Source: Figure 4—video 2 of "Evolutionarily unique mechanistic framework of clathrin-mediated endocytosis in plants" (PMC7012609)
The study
The authors use electron microscopy and live imaging of Arabidopsis thaliana to describe clathrin-mediated endocytosis and the traffic that follows it, and test what the actin cytoskeleton does in these processes.

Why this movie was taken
It is part of the tests of actin's role in the behaviour of internal compartments. Epidermal cells of dark-grown seedling hypocotyls express ST-RFP (red, Golgi apparatus) and CLC2-GFP (green, clathrin light chain 2; larger structures are the early endosome/trans-Golgi network, EE/TGN, and smaller foci are endocytic spots). Left panel, labelled DMSO: mock treatment. Right panel, labelled LatB: latrunculin B, a drug that depolymerises actin filaments, 10 µM for 1 h. Imaging is dual-channel TIRF, which illuminates only a shallow layer at the cell surface (about 100 nm), with the two channels taken sequentially. The printed clock, at top right, is in seconds and runs from 0.0 to 59.7. Scale bars 5 µm.

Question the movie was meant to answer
How do the distribution and movement of the Golgi and EE/TGN compare between mock-treated and latrunculin B-treated cells?

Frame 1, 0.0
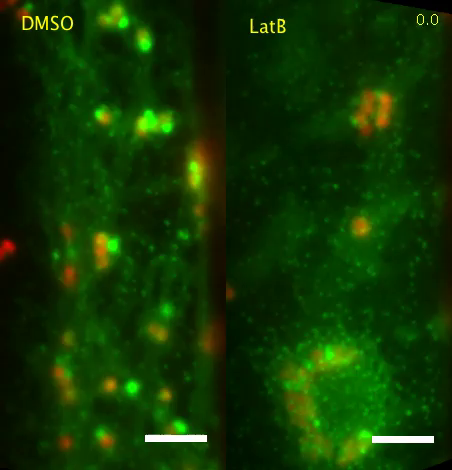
Each hypocotyl epidermal cell keeps its secretory and endocytic machinery in a thin cytoplasmic layer squeezed between the central vacuole and the plasma membrane. Golgi stacks (ST-RFP) process cargo. The EE/TGN, where CLC2-GFP marks clathrin, receives endocytosed material and sorts it together with secretory cargo, while small CLC2 foci mark clathrin-coated endocytic sites on the plasma membrane. In plant cells generally, myosin XI motors pull organelles along actin cables, which keeps them stirred and dispersed. Latrunculin B binds actin monomers so filaments disappear, testing how far the arrangement and movement of these compartments depend on that network.

After an hour of treatment the distributions already differ. The mock-treated cell has Golgi bodies scattered along its length, many with a CLC2-rich EE/TGN beside them. A few EE/TGN bodies appear to lie apart, as free TGNs do, though organelles moving between the sequential exposures could exaggerate such offsets. In the LatB cell, Golgi bodies are gathered into a tight group and a large arc with CLC2 signal among them, leaving most of the cortex without them. The arc borders a rounded domain, possibly cytoplasm over the nucleus. Small CLC2 foci still dot the membrane, so clathrin is still present there without intact actin. Movement cannot be judged yet.

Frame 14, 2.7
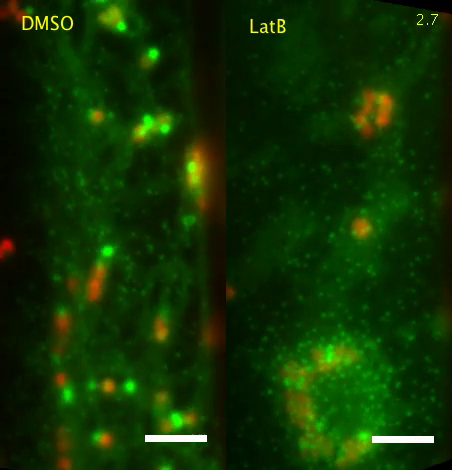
Organelle transport now separates the two cells. In the mock-treated cell, Golgi bodies travel along the cell edge in file, one covering roughly 3–4 µm in 2.7 s, while others barely move. The central Golgi pair creeps, then surges about 2 µm toward the lower end as its EE/TGN lags behind, so their association is loose. This uneven, directed motion fits myosin pulling organelles along actin cables, with pauses when they detach or are tethered, though streaming cytoplasm may carry some along.

A small CLC2-rich body, probably a free EE/TGN, drifts toward a nearly stationary Golgi and slows beside it. On that Golgi's other side, a bright EE/TGN keeps its gap of nearly 2 µm. Because neither moves much, sequential exposure cannot explain this separation, which strengthens the case for independent EE/TGN.

In the LatB cell, the Golgi group, the lone body and the arc stay essentially in place, as expected if actin supplies long-range transport and the compartments are stranded in clusters.

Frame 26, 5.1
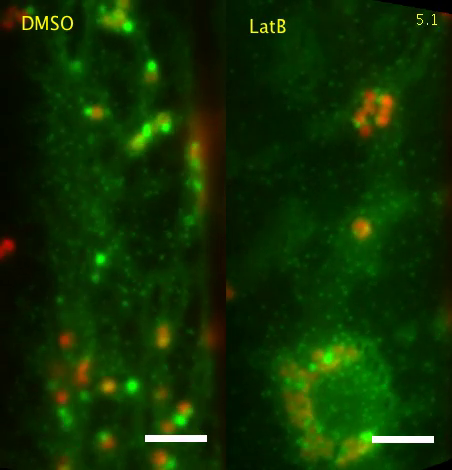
In the mock-treated cell, a Golgi body and its EE/TGN part company. The central Golgi pair runs about 7 µm toward the lower end in 2.4 s, close to 3 µm/s and without an obvious pause, while the CLC2-rich EE/TGN behind it moves less than 1 µm. Their link has therefore broken rather than just stretched. A neighbouring Golgi runs parallel but slower, and others nearby hardly move, so the pull probably acts on individual organelles, consistent with myosin on actin tracks, rather than bulk flow alone.

A small EE/TGN-like body also travels without a Golgi near the upper end, showing that these compartments can move independently. Other associations hold: one upper Golgi–EE/TGN pair advances together by about 1 µm. The small CLC2 body that had slowed beside the stationary Golgi now drifts away, so that encounter was brief and shows no lasting docking.

In the LatB cell, the Golgi cluster, lone body and arc only jostle in place, leaving clustered organelles with no comparable way to disperse.

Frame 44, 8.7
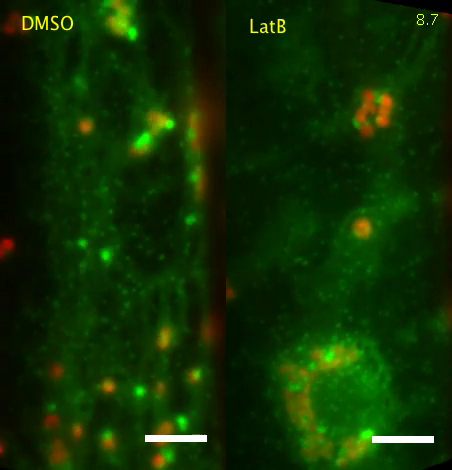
In the mock-treated cell, an EE/TGN leaves its Golgi and becomes a free, fast-moving compartment. The CLC2-rich body first swings around its Golgi, then separates by 6.3 s and runs about 10 µm toward the lower end. It holds about 7.7 µm/s for 0.9 s, covering roughly 7 µm, then almost stops about 2 µm from another Golgi-free EE/TGN. The Golgi left behind drifts only 1–2 µm. In Nicotiana leaf cells, the myosin-bound MyoB compartment can exceed 7 µm/s whereas Golgi average about 1 µm/s and may ride passively in the stream (PMC4591342). A sprint this fast, with an abrupt stop, therefore fits myosin XI engaging and releasing an actin track, though a local streaming current could add speed. This time the EE/TGN departs, so either partner can leave.

Nearby, a Golgi–EE/TGN pair travels about 3 µm together and reaches a small group of similar compartments. They crowd together there, but whether they bind is unclear.

In the LatB cell, the Golgi cluster, lone body and arc keep their positions, and no EE/TGN breaks away. This supports an actin requirement for long runs.

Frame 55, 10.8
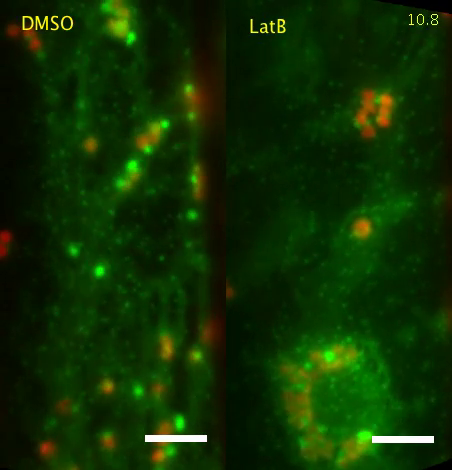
In the mock-treated cell, the crowded Golgi and EE/TGN group is pulled out into a file, so its members were not rigidly bound. The leading Golgi–EE/TGN unit advances about 2.5 µm toward the lower end, while the EE/TGN at the rear hardly moves. Separate Golgi and CLC2-rich bodies emerge between them along one oblique line, probably a shared actin bundle or a thin cytoplasmic strand.

Stop-and-go motion is independent for each organelle. A lone Golgi glides about 1.5 µm and halts after about 1 s. The brighter free EE/TGN, at rest until 9.9 s, then moves off at around 1.5 µm/s, so its stop was only a pause. Along one cell edge near the lower end, a Golgi–EE/TGN pair runs about 1.5 µm upward, while Golgi along the opposite edge run 2–3 µm downward and those closest to the climber barely move. One uniform stream could not do this, but cytoplasm circulating down one side and up the other could, as could actin bundles of opposite polarity on the two sides.

In the LatB cell, the Golgi cluster, lone body and arc still hold their arrangement, with no file formation or escape.

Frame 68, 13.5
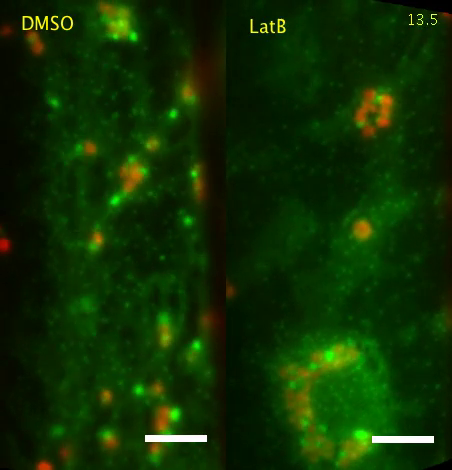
In the mock-treated cell, organelle traffic keeps feeding into one oblique route, strengthening the idea of a shared actin bundle or cytoplasmic strand. The leading Golgi–EE/TGN unit advances about 5 µm, reaching nearly 3 µm/s, then slows after 12.9 s. The bright EE/TGN behind it halts by 12.6 s, and the Golgi cluster further back catches up with a stalled Golgi and bunches again. Another Golgi turns off the cell edge onto the same line, with an EE/TGN trailing increasingly far behind. Files and groups therefore seem to form and dissolve as individual organelles stop and start, probably through changing myosin engagement or local crowding.

The two free EE/TGN bodies disappear from the membrane layer, the dimmer one first. The brighter pauses, then only a diffuse CLC2 patch lies about 2–3 µm away. Movement deeper, beyond TIRF illumination, is likelier than clathrin loss, but unproven.

In the LatB cell, the organelles shift only slightly within their cluster and arc; none is delivered or exported.

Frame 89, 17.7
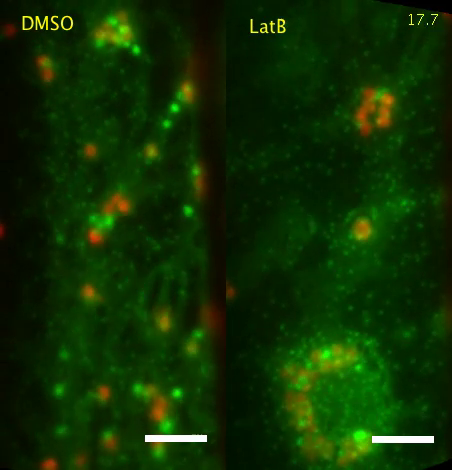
In the mock-treated cell, a Golgi body breaks out of its cluster and overtakes an EE/TGN. While the cluster creeps about 2–3 µm down the oblique route, one Golgi slides past the CLC2-rich body and leads it by 17.7 s. Organelles can therefore pass on a shared route, perhaps using parallel filaments in a bundle. Farther ahead, the front Golgi advances about 4 µm, but its EE/TGN swings around it and then fades, probably moving deeper. Behind, two small CLC2 bodies file away from an edge Golgi along the same line.

The diffuse CLC2 patch sharpens into a compact body as it moves toward the lower end, supporting a temporary excursion out of the TIRF layer rather than clathrin loss. Another small CLC2 body appears to run about 11 µm along the opposite side of the cell, without a Golgi.

In the LatB cell, the Golgi–EE/TGN clusters remain stranded. Membrane CLC2 foci look sharper, but field-wide blur beforehand suggests refocusing, not recruitment.

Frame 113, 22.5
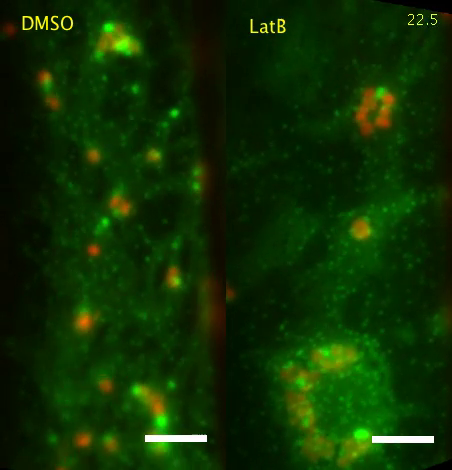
In the mock-treated cell, Golgi bodies pass a stalled EE/TGN, and the first of them carries clathrin-rich material of its own. The leading Golgi runs about 4 µm in 1.5 s. A diffuse CLC2 patch separates from beside the stalled body by 18.0 s and rides on this Golgi's trailing side, probably its own EE/TGN lying slightly deeper, while the brighter body stays put. Some Golgi–EE/TGN units therefore travel together through a crowd whose other members rest. The Golgi then slows as it closes on a creeping Golgi. Their signals overlap by 20.7 s, which suggests crowding but does not demonstrate fusion. A second Golgi leaves the cluster, slips past the stalled EE/TGN and continues at under 1 µm/s.

Across the cell, a Golgi–EE/TGN pair travels about 3.5 µm in the opposite direction, so one uniform flow is excluded, although separate streams on the two sides are not. A small CLC2 body breaks from the upper cluster, sprints about 2.3 µm within 0.9 s and almost stops. The file beside the edge Golgi stalls, and that Golgi fades, probably moving deeper.

In the LatB cell, the clusters and lone body hold position. Within the Golgi group, one CLC2-rich spot fades while another brightens 2–3 µm away by 21 s, so only local change occurs.

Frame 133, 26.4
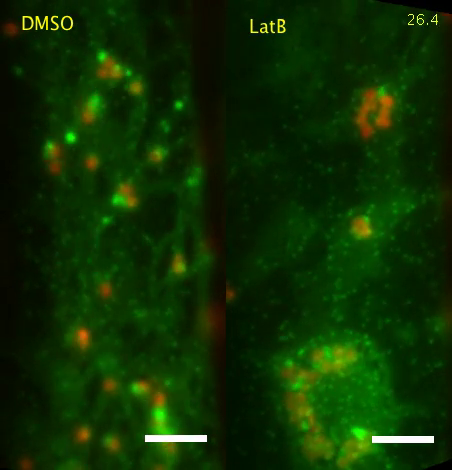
In the mock-treated cell, the crowded upper Golgi–EE/TGN group breaks up along two diverging branches. A Golgi with its EE/TGN trailing behind leaves down one side at about 2 µm/s, while another Golgi travels about 3 µm down the other. The cluster therefore looks like a temporary pile-up, perhaps where actin bundles or cytoplasmic strands fork. Faint CLC2 strands elsewhere, probably cytosolic protein between vacuolar surfaces, make a branched cytoplasm plausible.

Ahead of that pair, a CLC2-rich body runs about 6–7 µm without a Golgi, diffuse at first and sharp by 25.8 s. This again suggests movement up into the TIRF layer rather than clathrin recruitment.

Near the cell edge, one Golgi moves off first and opens a gap of about 3 µm. The Golgi–EE/TGN pair behind it stays nearly still until 24 s, then accelerates to nearly 3 µm/s and closes up, so starts are individual even on one path.

In the LatB cell, the Golgi group and arc only jostle; neither disperses.

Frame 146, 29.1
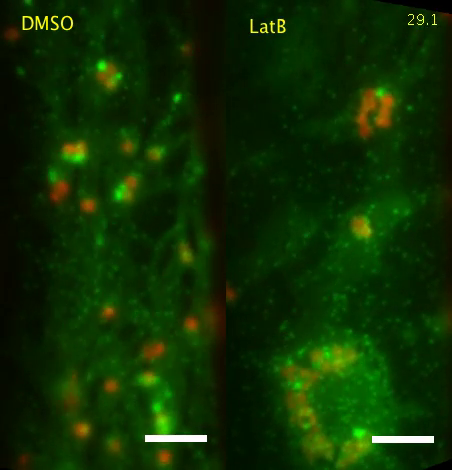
In the mock-treated cell, a free EE/TGN and a Golgi come together, so association is as changeable as separation. The Golgi with its own trailing EE/TGN travels about 3 µm and catches the slower CLC2-rich body. By 28.2 s they form a compact, rotating group that almost stalls. Contact may be docking or just a pile-up; fusion cannot be judged.

On the diverging branch, the other Golgi continues about 5 µm at nearly 2 µm/s. A nearby Golgi rests until 27.6 s, then runs over 3 µm without any obvious neighbour starting with it, again suggesting individual engagement with actin.

On the opposite side near the lower end, one Golgi runs upward along the cell edge at about 4 µm/s, and another group climbs about 4 µm, leaving its neighbouring EE/TGN behind. Golgi on the other half of the cell run up to 3.5 µm downward, so the two directions occupy different sides, as in circulating cytoplasm or oppositely oriented actin bundles.

In the LatB cell, the stranded clusters, arc and lone body neither lose nor gain organelles visibly.

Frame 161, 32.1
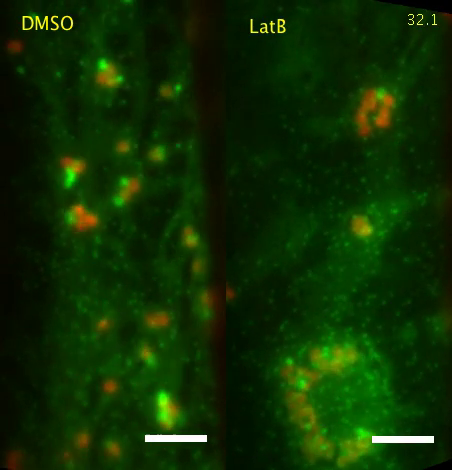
In the mock-treated cell, Golgi catch up with stalled or slower neighbours, so clusters and files form from unequal speeds. On one side, a Golgi group runs about 2.5 µm down while the lone Golgi ahead makes just over 1 µm. They touch by 31.5 s, and the EE/TGN follows after briefly dimming, perhaps through a small change in depth.

Along the opposite edge, a Golgi climbs about 4.5 µm at roughly 1.5 µm/s, then slows behind a creeping Golgi–EE/TGN pair; another pair appears behind, building an upward file. Down on one side and up on the other is still the prevailing pattern, which streaming could produce. An exception lies more than 10 µm higher on the climbing side, where a Golgi descends nearly 4 µm and draws level with a small CLC2 body that has edged upward. Such a descent fits engagement with an actin track of the other polarity, though a local counter-current remains possible.

In the LatB cell, the clusters, arc and lone body still only jostle, so organelles already grouped stay together and none of the others is brought in.

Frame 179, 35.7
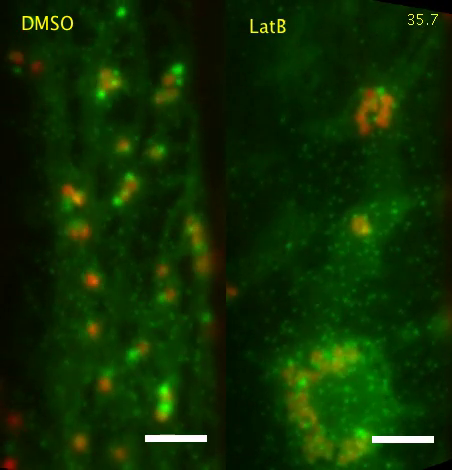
In the mock-treated cell, a Golgi body reverses direction along its own path, the clearest reversal so far. The Golgi beside the small CLC2 body descends nearly 2 µm, pauses until 34.5 s, then climbs back while that CLC2 body hardly moves. It meets Golgi and an EE/TGN coming down the cell edge, so this is probably a switch between antiparallel actin filaments rather than streaming, though recoil on a tether is possible.

Departures remain individual. One Golgi leaves the left-hand cluster after 33.9 s and runs about 4 µm down, peaking near 3 µm/s. Another slips off the bright lower EE/TGN group and appears to run about 10 µm upward at roughly 4 µm/s into the edge file, leaving that EE/TGN behind. An EE/TGN also leaves the neighbourhood of a Golgi, climbs about 2.5 µm without one and reaches the lower of two neighbouring Golgi by 34.2 s. In the upper cluster, an EE/TGN swings halfway round nearly stationary Golgi, so their contact is flexible.

In the LatB cell, organelles remain stranded, with no run or reversal.

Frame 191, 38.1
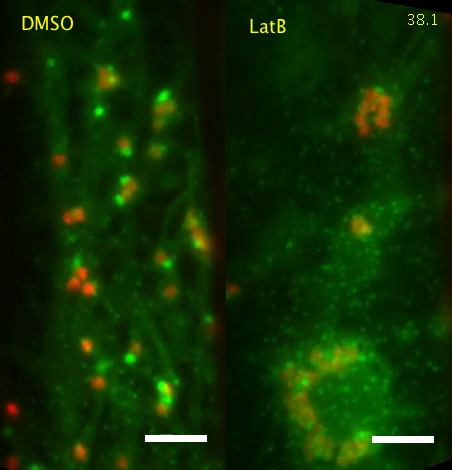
In the mock-treated cell, an EE/TGN moves from one Golgi to another. The CLC2-rich body that had reached the lower of two neighbouring Golgi at 34.2 s swings around it, leaves it nearly stationary after about 2 s, climbs about 2.5 µm in all and lies against the upper one by 37.2 s. Because the first contact was itself so short, this looks more like a free EE/TGN passing along a row of Golgi than a settled partner being exchanged; contact does not prove that cargo is transferred. In the upper cluster, the EE/TGN that had swung round the Golgi now detaches, moves over 1 µm by 36.9 s and parks, so its flexible contact preceded release.

Starts remain individual. The lower left Golgi pair rests until 36.9 s, then runs about 3.5 µm with its EE/TGN trailing and piles into a slow Golgi, while the pair behind creeps only 1.5 µm. Another Golgi descends about 7.5 µm toward them, reaching roughly 4 µm/s, probably pulled by myosin along the same route.

In the LatB cell, the clusters, arc and lone body still only jostle, and no EE/TGN leaves.

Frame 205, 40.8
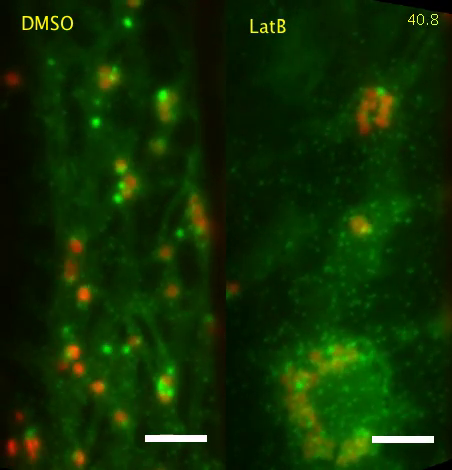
In the mock-treated cell, the EE/TGN that appeared to switch Golgi partners leaves the second Golgi too. After about 3 s of contact it swings aside, departs after 39.9 s, covers nearly 2 µm by 40.5 s and pauses, while that Golgi hardly moves. The partner change was therefore a brief encounter with no sign of stable docking.

The left-hand Golgi group rotates into an oblique row, then splits. Two Golgi and an EE/TGN run almost 4 µm at about 2.7 µm/s, slowing as they reach a Golgi ahead, while the third Golgi stays put, probably tethered or disengaged from myosin. From behind, a Golgi catches a slower pair at over 4 µm/s; this group then stretches into a file. Another Golgi climbs about 3.5 µm nearby, so opposed traffic continues. A diffuse CLC2 patch sharpens into a compact body by 39.9 s, again probably rising into the TIRF layer.

In the LatB cell, the clusters, arc and lone body only jostle.

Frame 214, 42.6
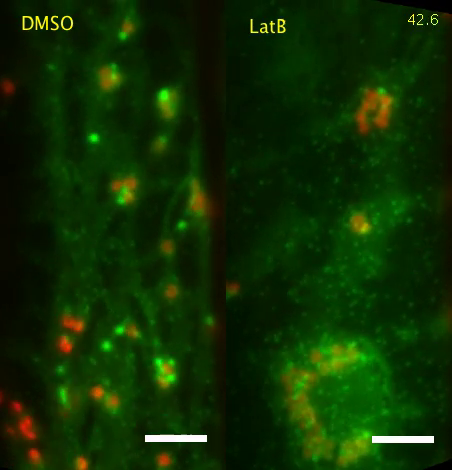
In the mock-treated cell, fast Golgi overtake or collect a resting one. On the left-hand route, two Golgi run about 6 µm toward the lower end at just over 3 µm/s. The first passes a Golgi that stays put until about 41.7 s. That Golgi starts only as the second draws against it, then travels over 2 µm beside it. Contact may have pushed or dragged it free, or it may have engaged myosin independently.

Ahead of them, a Golgi cluster slides down and fades by 42.6 s, probably moving deeper, while its CLC2-rich EE/TGN remains visible, so the partners do not share the same depth or path. Nearby, a Golgi climbs just over 1 µm to a stationary one, so traffic is still opposed. Near the upper end, a descending Golgi meets a previously free EE/TGN. A central file also closes into a compact group that nearly stalls, another temporary pile-up.

In the LatB cell, the clusters, arc and lone body only jostle.

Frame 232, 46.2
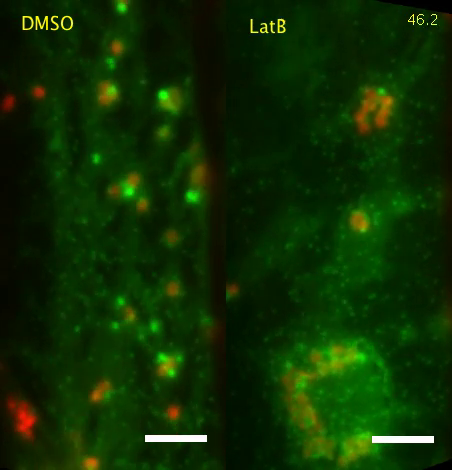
In the mock-treated cell, EE/TGN bodies can lead as well as trail, so Golgi do not simply tow them. Near the lower centre, an EE/TGN swings past its Golgi and climbs about 2 µm by 44.4 s, while the Golgi follows only about 1 µm. A CLC2-rich body also appears to leave the bright lower group, runs over 2 µm upward and parks by 43.8 s.

At the cell edge, a free EE/TGN reaches another CLC2 body beside a Golgi. Their elongated signal becomes compact by 46.2 s, consistent with contact or fusion, which TIRF cannot separate.

The left-hand Golgi trio follows the CLC2 bodies ahead of it downward, splits and fades by 45.6 s, probably passing deeper. On the opposite side, a Golgi climbs nearly 4 µm at about 1 µm/s, so opposed traffic persists. The central group loosens as one Golgi edges out after 45 s.

In the LatB cell, the clusters, arc and lone body only jostle.

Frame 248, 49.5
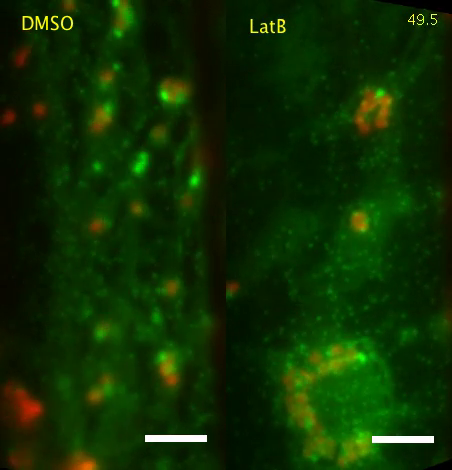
In the mock-treated cell, the central Golgi–EE/TGN group is pulled apart in opposite directions. One Golgi climbs more than 4 µm obliquely at about 1.3 µm/s, while its former neighbour descends about 3 µm. The group sat near the middle, between the side where organelles mainly descend and the side where they mainly climb. Its members probably engaged actin tracks of differing polarity, although shear between two opposed streams could also separate them. The CLC2-rich signal also resolves into two bodies: a smaller one follows the climbing Golgi by 48.3 s, then the brighter one catches it up. They could be two touching EE/TGNs or one dividing.

At the cell edge, the compact CLC2 signal that might have meant fusion resolves into two spots by 46.8 s, favouring contact without fusion, although they later become hard to separate.

Higher up, a Golgi descends about 2.5 µm and slides past a small CLC2 body. Elsewhere, single Golgi climb into the upper-right and lower groups, so clusters form while the central one dissolves.

In the LatB cell, the clusters, arc and lone body only jostle.

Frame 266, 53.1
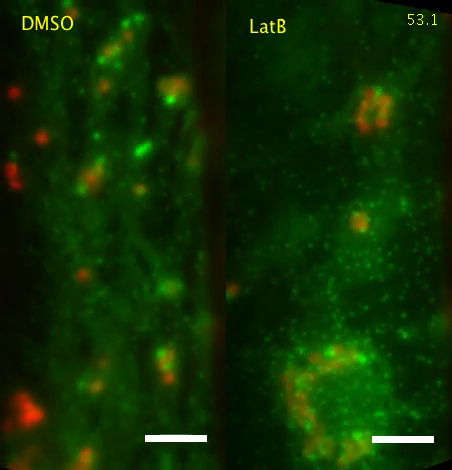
In the mock-treated cell, a moving Golgi group sweeps up an EE/TGN that was standing still. The group descends almost 5 µm at about 1.3 µm/s with its own EE/TGN trailing. The small CLC2 body ahead hardly moves until they meet near 51.9 s, then shifts about 1.5 µm alongside it. It was probably pushed or tethered, though independent myosin engagement is possible. Behind, another CLC2 body leaves a slowing Golgi and runs about 3.5 µm along the same route.

In the dim flank beside the brightly lit cortex, which may belong to the neighbouring cell, two Golgi separate. The leader runs more than 4 µm, catches a slower Golgi by about 51.6 s, and both continue in file. On the climbing side of the main cell, a Golgi rises about 2 µm into the upper-right cluster.

The two central CLC2-rich bodies turn together and remain in contact, still compatible with either touching EE/TGNs or one dividing.

In the LatB cell, clusters, arc and lone body only jostle.

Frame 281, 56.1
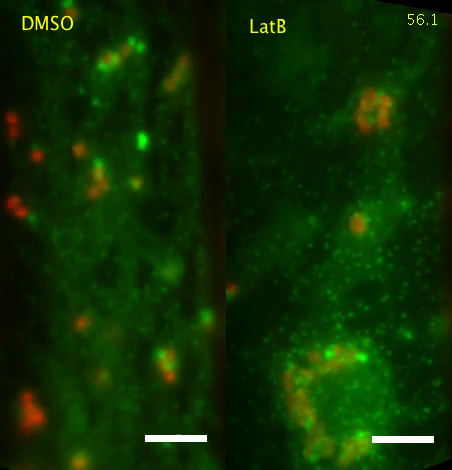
In the mock-treated cell, the EE/TGN swept up by the moving Golgi group comes loose again, which weakens the idea of a firm tether. The Golgi group nearly stalls, turning within less than 1 µm. Meanwhile that small CLC2 body moves about 1 µm ahead by 54.3 s, then fades by 56.1 s, probably passing deeper. The group's other EE/TGN stays attached behind it.

Starts remain individual. A Golgi behind this group hardly moves until 54.0 s, then descends about 4.5 µm at just over 2 µm/s, while a lone Golgi beside its route makes only about 1.5 µm. Farther down, another accelerates from about 1 to 1.5 µm/s, consistent with changing myosin engagement.

The upper-right cluster stretches into an oblique file as its leading edge climbs about 2 µm. Its bright EE/TGN fades after 54.9 s, so the partners again differ in depth or path. The paired central CLC2 bodies rotate upright without separating.

In the LatB cell, the clusters, arc and lone body only jostle.

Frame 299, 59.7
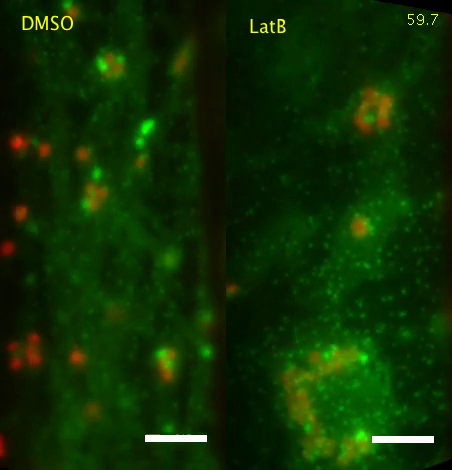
In the mock-treated cell, free EE/TGN bodies travel between groups. A CLC2-rich body leaves the end of an upper Golgi–EE/TGN file by 56.4 s, descends about 6 µm and meets the paired central CLC2 bodies by 58.2 s. By 59.7 s a smaller body lies at the far end of the pair, so the newcomer may have passed along it rather than fused. The donor group draws into a compact cluster. Near the lower right, another EE/TGN without a Golgi climbs about 8 µm from 57.3 s, passes a nearly stationary Golgi–EE/TGN group and slows at the end.

The lower-left Golgi cluster climbs about 4.5 µm and opens into separate bodies, while a Golgi a few micrometres away descends nearly 3 µm. The climbing cluster lies in the dim flank and may belong to the neighbouring cell, so it says little about opposed tracks within one cell.

In the LatB cell, a CLC2-rich spot fades at one end of the Golgi group as another brightens at its centre, but no organelle leaves. Across the minute clusters, arc and lone body neither disperse nor make runs, while individual membrane CLC2 foci vanish and new ones appear. Intact actin therefore appears necessary for long-range Golgi and EE/TGN transport and dispersed distribution, but not for clathrin to keep assembling at the membrane.

